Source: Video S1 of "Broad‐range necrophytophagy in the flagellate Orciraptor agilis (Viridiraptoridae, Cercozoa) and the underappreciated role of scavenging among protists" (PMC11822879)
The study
The authors offer algae, fungi and cyanobacteria, live or freeze-killed, to cultures of the flagellate Orciraptor agilis (Viridiraptoridae, Cercozoa) and follow its behaviour by light microscopy and time-lapse photography, to assess its food range and how it handles different kinds of food.

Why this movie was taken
It covers one food type, the colonial green alga Eudorina elegans (Chlamydomonadales), whose cells lie together in a gelatinous colony. The colonies are dead; in the methods, algae were freeze-killed, thawed, washed and added to dense cultures of foraging O. agilis in demineralised water at about 20 °C. Single-panel colour transmitted-light time-lapse, apparently on an inverted microscope with a colour camera. No stain or fluorescent marker is mentioned; green is taken to be the algae's own pigment. Several colonies are in view. Nothing in the frames is labelled, and no clock or scale bar is visible; the frame interval, total duration, scale and O. agilis strain (OrcA01 or OrcA03) are not stated.

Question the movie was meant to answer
How, if at all, does O. agilis interact with a dead gelatinous colony, and what happens to the colony and its cells over time?

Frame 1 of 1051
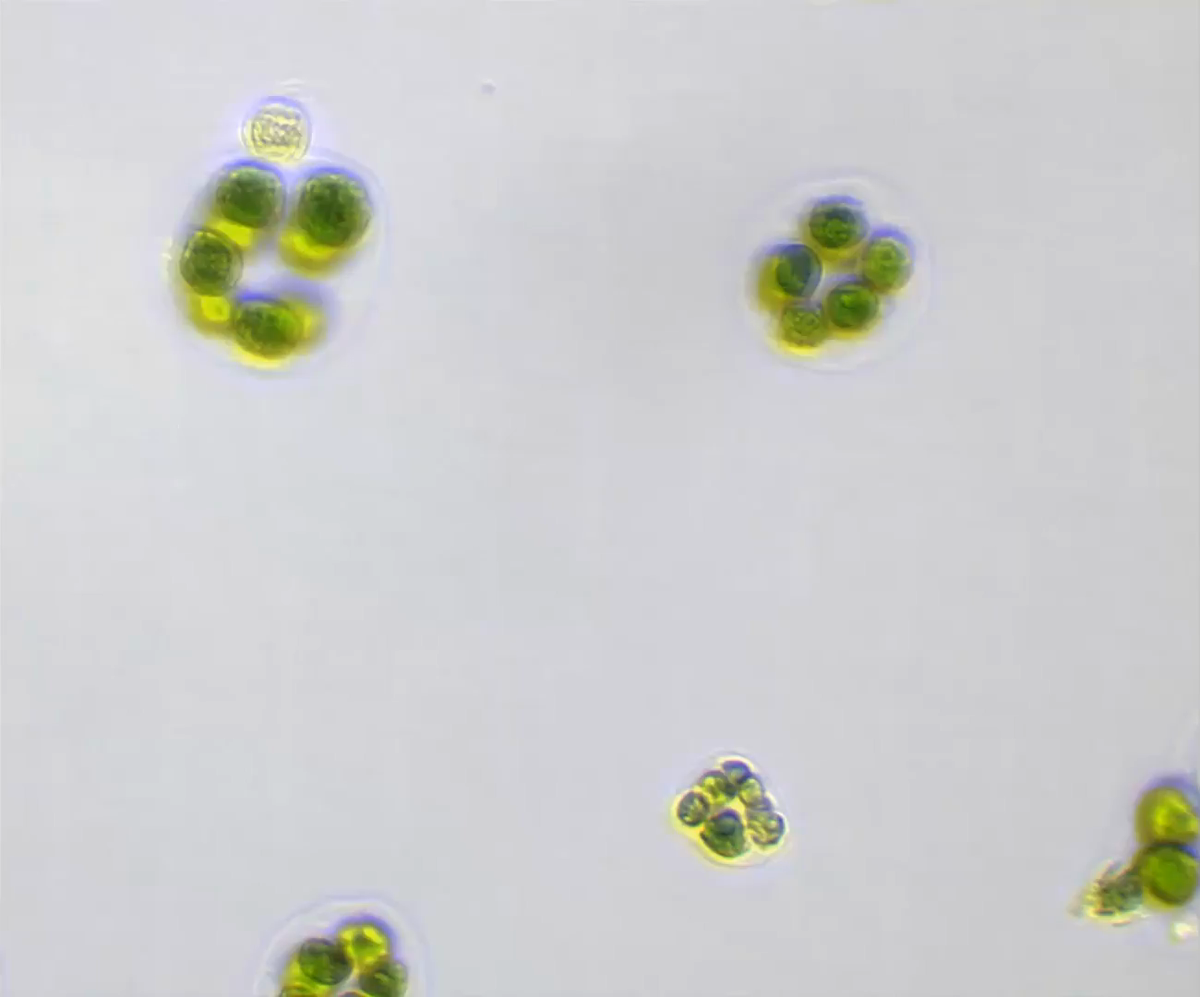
Each dead Eudorina colony is a small store of food packed in gel: chloroplast-filled cells sit in a shared extracellular matrix, which in volvocine algae is known to be built mainly from hydroxyproline-rich glycoproteins rather than cellulose. Freezing should have ruptured the membranes and stopped flagellar beating, but the cells here keep their rounded shape and most of their pigment, and a faint outer boundary still encloses several groups, so the matrix has largely survived.

The potential consumer, Orciraptor agilis, is a colourless gliding flagellate. On dead filamentous algae such as Mougeotia, it is known to attach, form an actin-rich contact zone, dissolve an opening in the cellulosic wall and draw out the contents. The experiment asks whether it can also deal with a colony, where gel stands between it and the cells.

Feeding cannot be judged from one frame. A pale, granular, rounded cell abuts the largest colony; it could be an unfed flagellate or an alga that has lost its pigment. A ragged, greenish body touching the cells at the right edge may be a feeding flagellate or a damaged alga. The smallest colony is compact with some paler cells, so colonies already differ before any interaction is shown.

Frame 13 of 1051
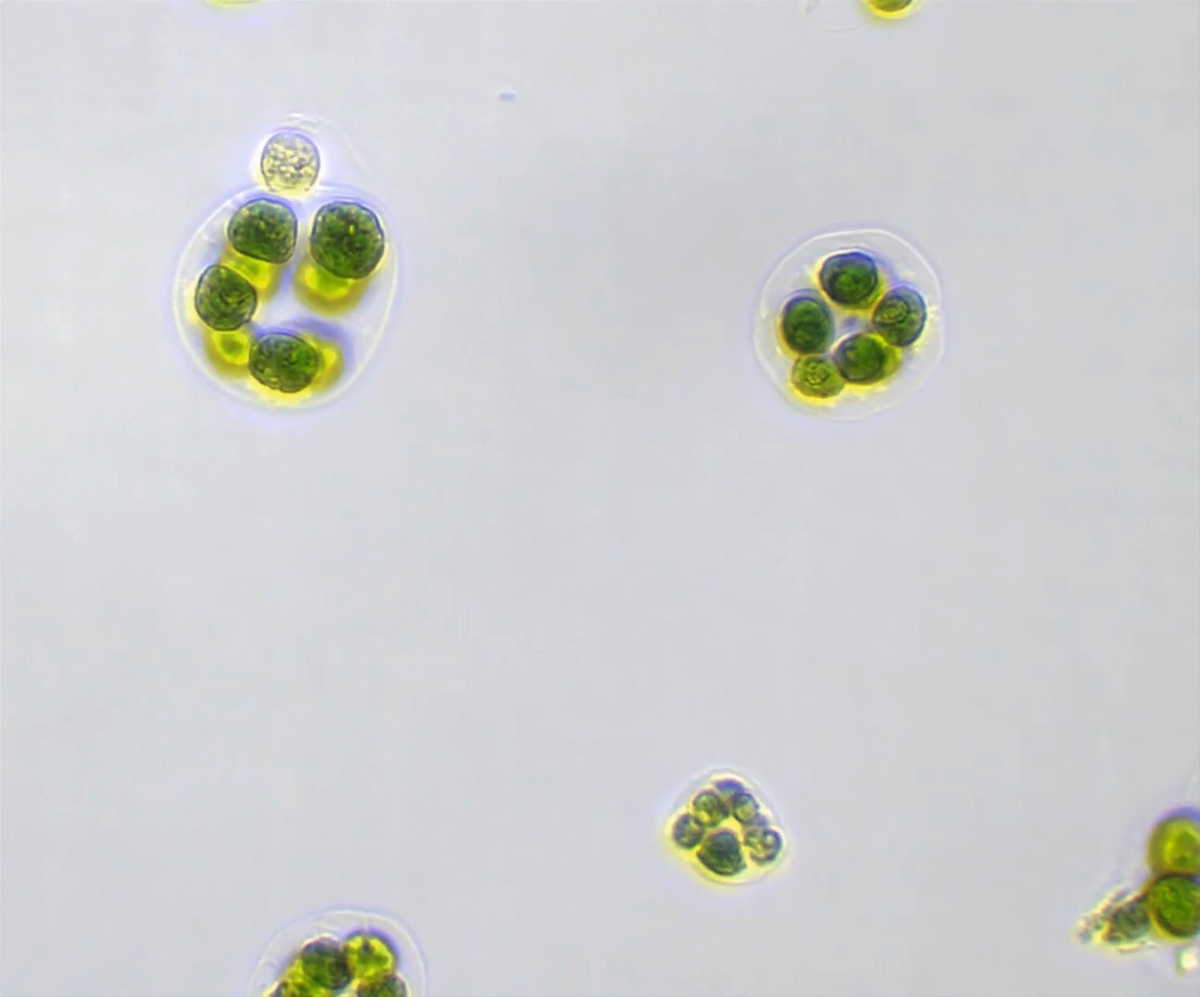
The dead colonies remain intact, and no flagellate can yet be seen opening the gel or emptying a cell. With the focus now better, a continuous matrix boundary surrounds the algae in the two upper colonies, and their cells keep their pigment and rounded outlines. The freeze-killed gel is therefore still a coherent barrier between any consumer and the cells. The colonies shift and tilt slightly, as dead, unanchored bodies would when carried by weak flow or settling; nothing suggests swimming.

The pale cell stays against the largest colony, outside its main boundary. Its granules look rearranged from moment to moment, which would fit a living flagellate with moving cytoplasm, but focus changes could contribute. At its outer end the faint arc resolves into a short hook and a longer strand with a free tip. Two unequal flagella held almost still would look like this, and gliding cercozoan flagellates of this kind usually carry two; a loosened flap of matrix is the less likely alternative. A bleached alga displaced from the colony is not yet excluded. The ragged body also keeps its contact with the neighbouring algae, without visible feeding.

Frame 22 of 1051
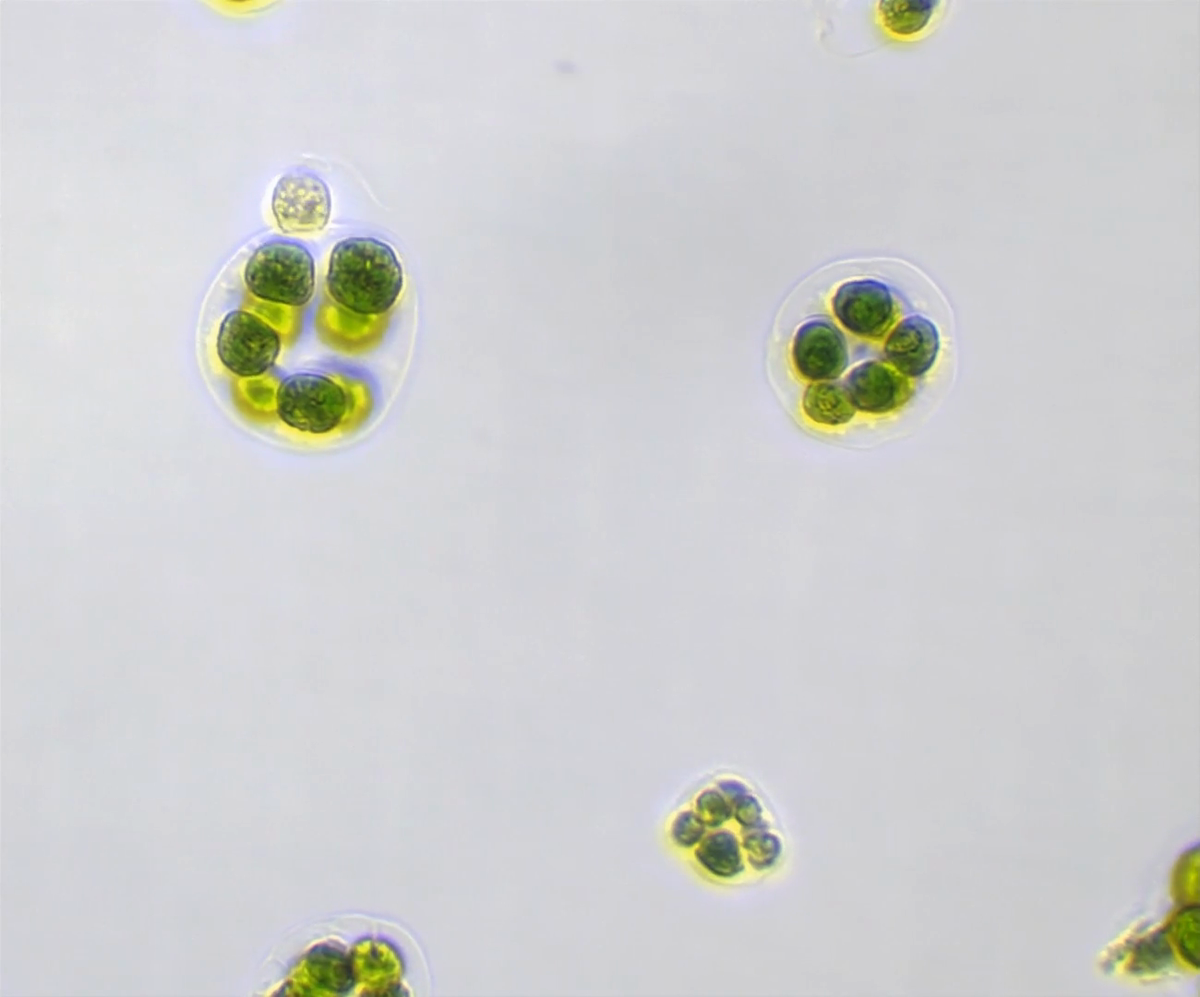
The pale cell is physically held to the largest colony: the colony drifts by less than one of its own algal cell widths, and the pale cell moves with it as one unit, keeping its place at the matrix edge, so adhesion or shared gel probably joins them. The cell's granules change arrangement repeatedly while the neighbouring algae keep their surface pattern. This strengthens the case for living, moving cytoplasm, and so for an attached flagellate, over a bleached dead alga. The hook and the longer strand at its outer end also travel with it and keep their shape, as flagella held still would.

Attachment has not yet become visible feeding. The boundary beneath the pale cell shows no clear opening, the algae inside keep their pigment and positions, and no pigmented material appears in the pale cell.

The smallest colony barely moves while the two upper colonies drift, so it has probably settled on the bottom. The ragged body moves with its neighbouring algae, again without visible transfer of contents.

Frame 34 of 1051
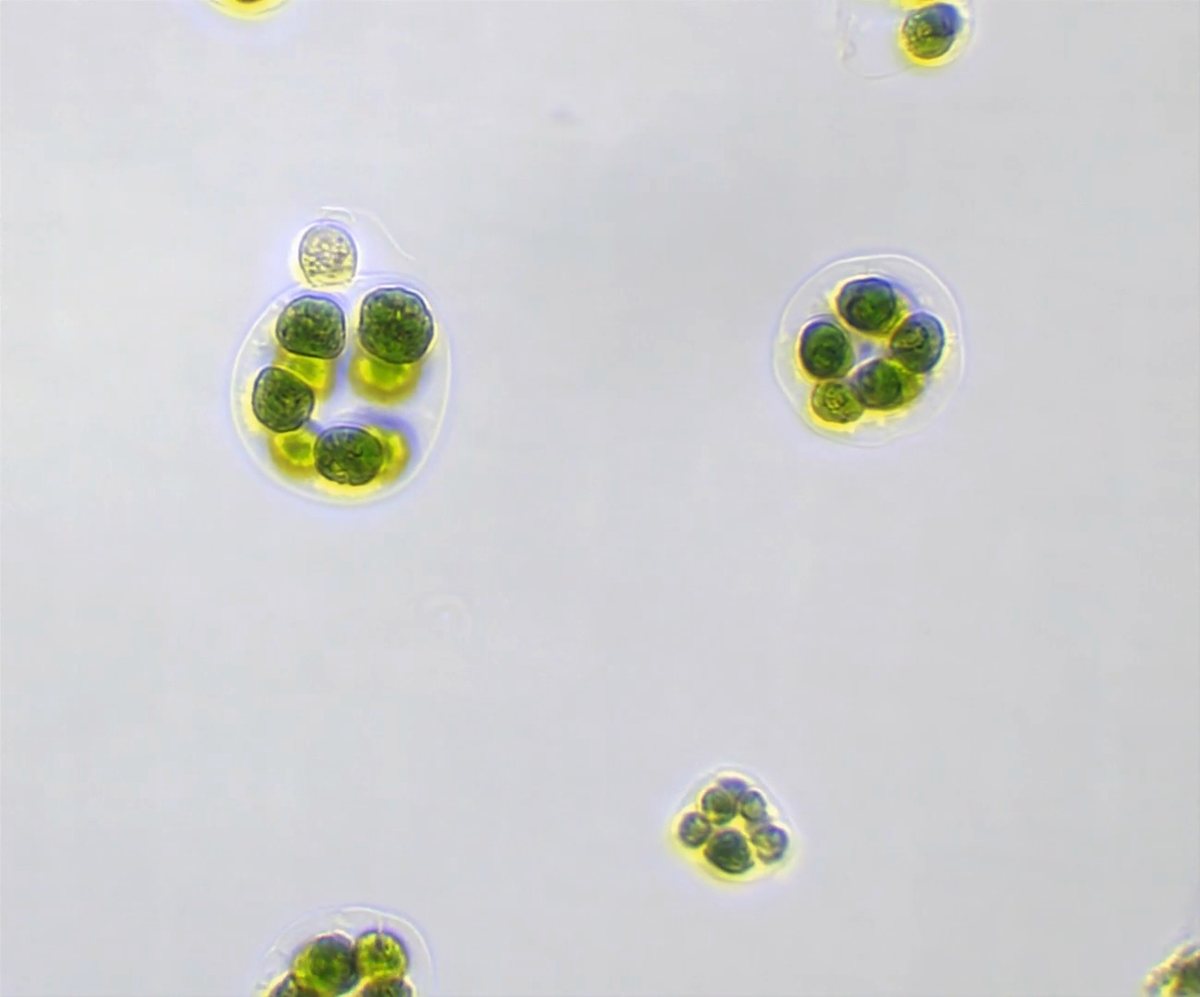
The pale cell is probably an Orciraptor holding onto the largest colony, but it has not visibly started to take food. The colony drifts by nearly one algal cell diameter and the pale cell goes with it, its flattened base against the matrix edge, so the bond withstands the movement. Its granules keep changing arrangement while the algae's surface pattern stays fixed, which again favours living cytoplasm. The matrix outline below the cell shows no clear breach, no alga has lost pigment, and no pigmented material has entered the pale cell. It may be preparing an opening in the gel, but that is a guess.

The short hook and the longer, free-tipped strand stay at its outer end. Their unequal lengths and free tip fit two flagella, and their constant shape shows that they are not beating while the cell holds on.

The smallest colony shifts slightly in step with its neighbour, so my inference that it was stuck down is weaker. The ragged body is leaving the field.

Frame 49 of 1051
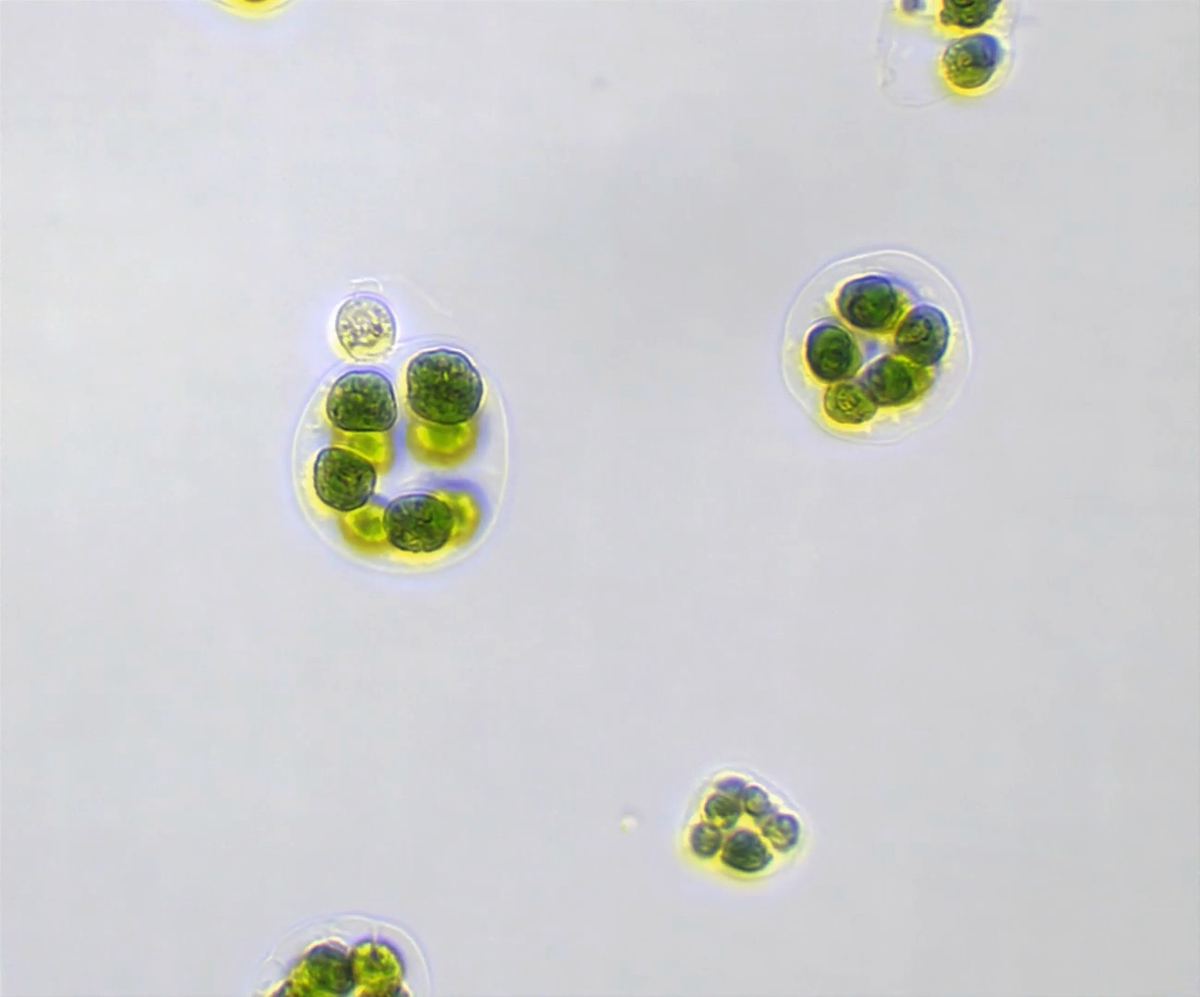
The presumed Orciraptor is reorganising its interior while still attached to the largest colony, but it is not yet visibly feeding. Its evenly granular cytoplasm gives way to fewer, coarser inclusions separated by clearer areas, and its body rounds up so that the formerly flattened base becomes more curved. The neighbouring algae keep their surface texture through the same interval, so focus alone is a poor explanation. Active cytoplasm, perhaps with vacuoles forming or merging before feeding, is more likely, although what the inclusions are cannot be told here.

The short hook and the long strand stay at the cell's free end in nearly the same shape. Their unequal lengths and shared origin again fit two quiet flagella.

The colony drifts by slightly more than one algal diameter, farther than its neighbours, and carries the attached cell along. With no beating visible, weak flow and uneven contact with the bottom explain this better than propulsion. The matrix outline remains unbroken and the algae keep their pigment.

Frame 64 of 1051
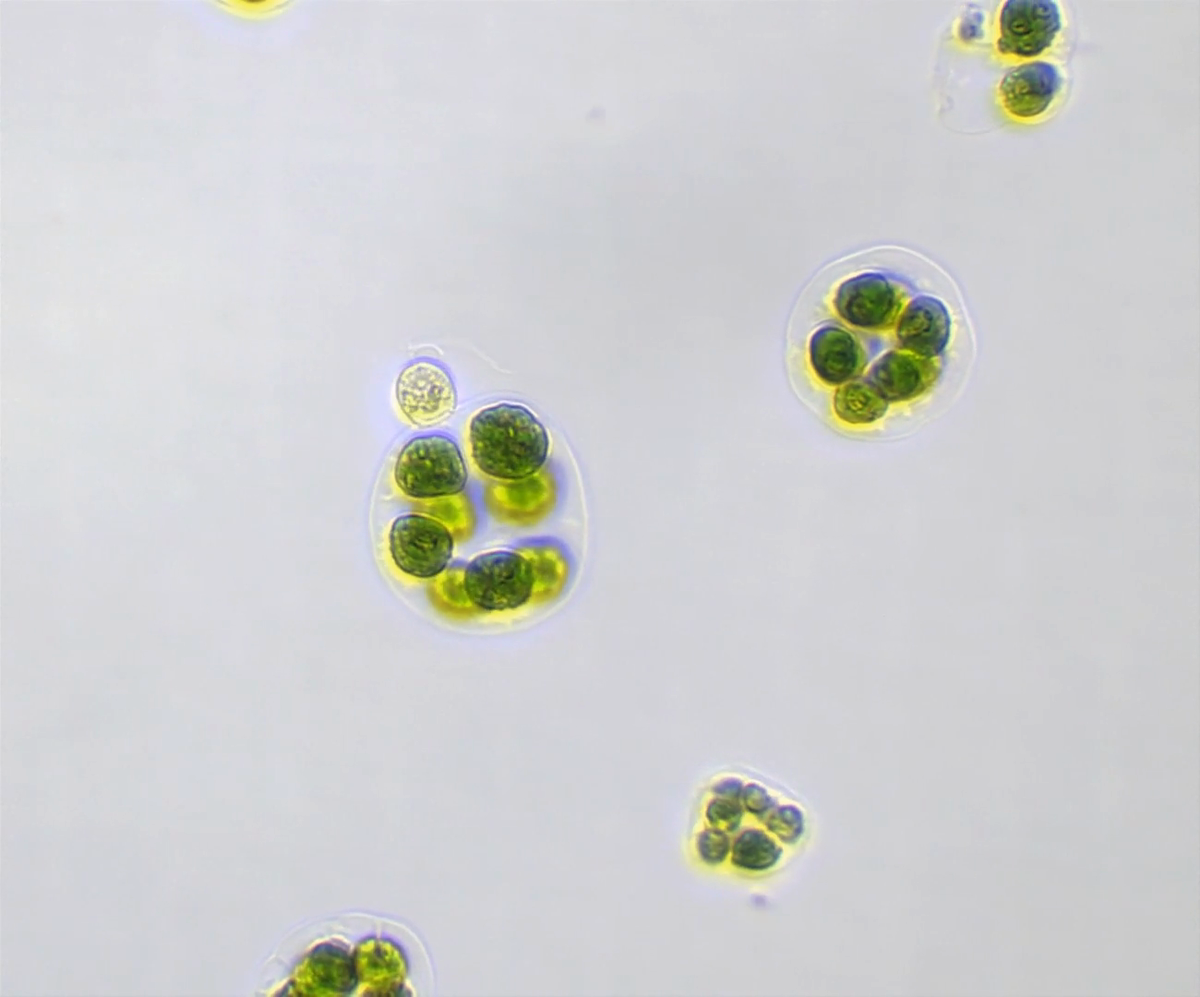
The presumed Orciraptor keeps its hold on the largest colony but still shows no feeding. As the colony drifts by more than one algal diameter and turns by a few degrees, the cell and its two strands drift and turn with it like one rigid piece, so the attachment is firm. The cell becomes a little narrower, and its fine, evenly spread granules return. The coarser interior was therefore temporary, which weakens my suggestion of vacuoles forming for feeding. The matrix outline is unbroken and the algae stay pigmented.

A tiny particle passes the smallest colony in roughly the drift direction of the largest and upper right colonies, which supports weak flow. The two colonies that barely move probably rest on the bottom.

The upper right colony, now further into view, has two pigmented algae beside a nearly empty stretch of matrix containing a small, dark remnant. Cells may have been lost there by freeze-thaw damage or earlier feeding; neither was seen.

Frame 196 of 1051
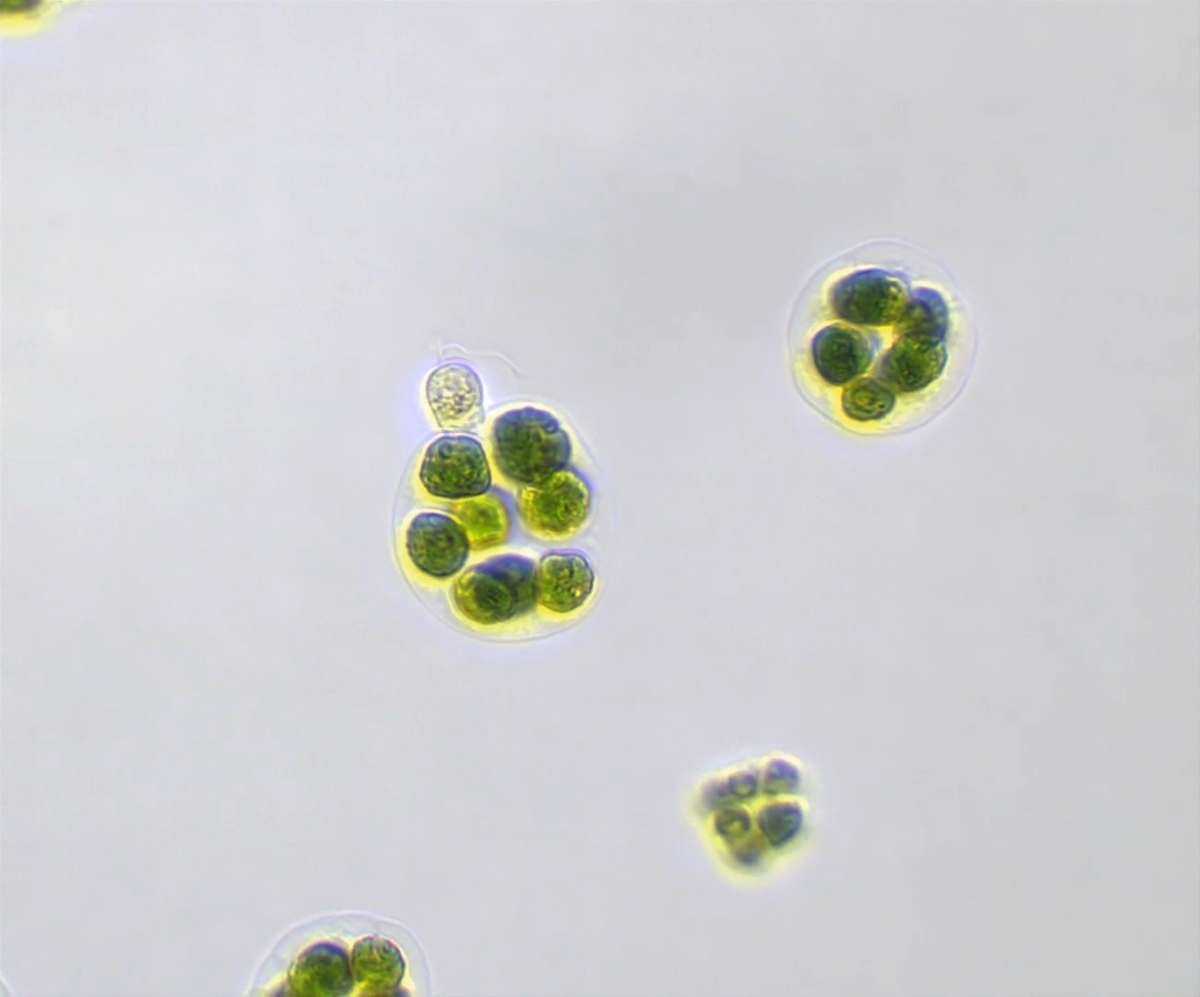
The presumed Orciraptor is changing shape against the gel but is still not visibly feeding. Its rounded body lengthens slightly and becomes straight-sided, with a flatter, clearer base toward the nearest alga, and its granules keep rearranging. A living cell remodelling its contact could do this, perhaps to work on the matrix, but no hole is resolved and no pigmented material enters it. The two unequal strands keep their place at its free end and still do not beat.

Other flagellates are probably foraging nearby. Early on, a pale, rounded, out-of-focus body of similar size appears at quite different places in successive views, crossing several of its own diameters between them, which is much faster than the colonies drift. Shortly afterwards a similar body comes in beside a colony at the edge of the field and passes just above the attached cell. Over these few frames that colony swings into view and ends several algal diameters from where it began. A free flagellate dragging or pushing the colony would explain this, though no link is seen.

The largest colony shifts early on, then almost stops. Its deeper algae sharpen mainly because focus moved; the colony shows at least eight pigmented cells, none emptied. The smallest colony also turns slightly, so it is not firmly fixed. The upper right colony with the missing cells leaves the field.

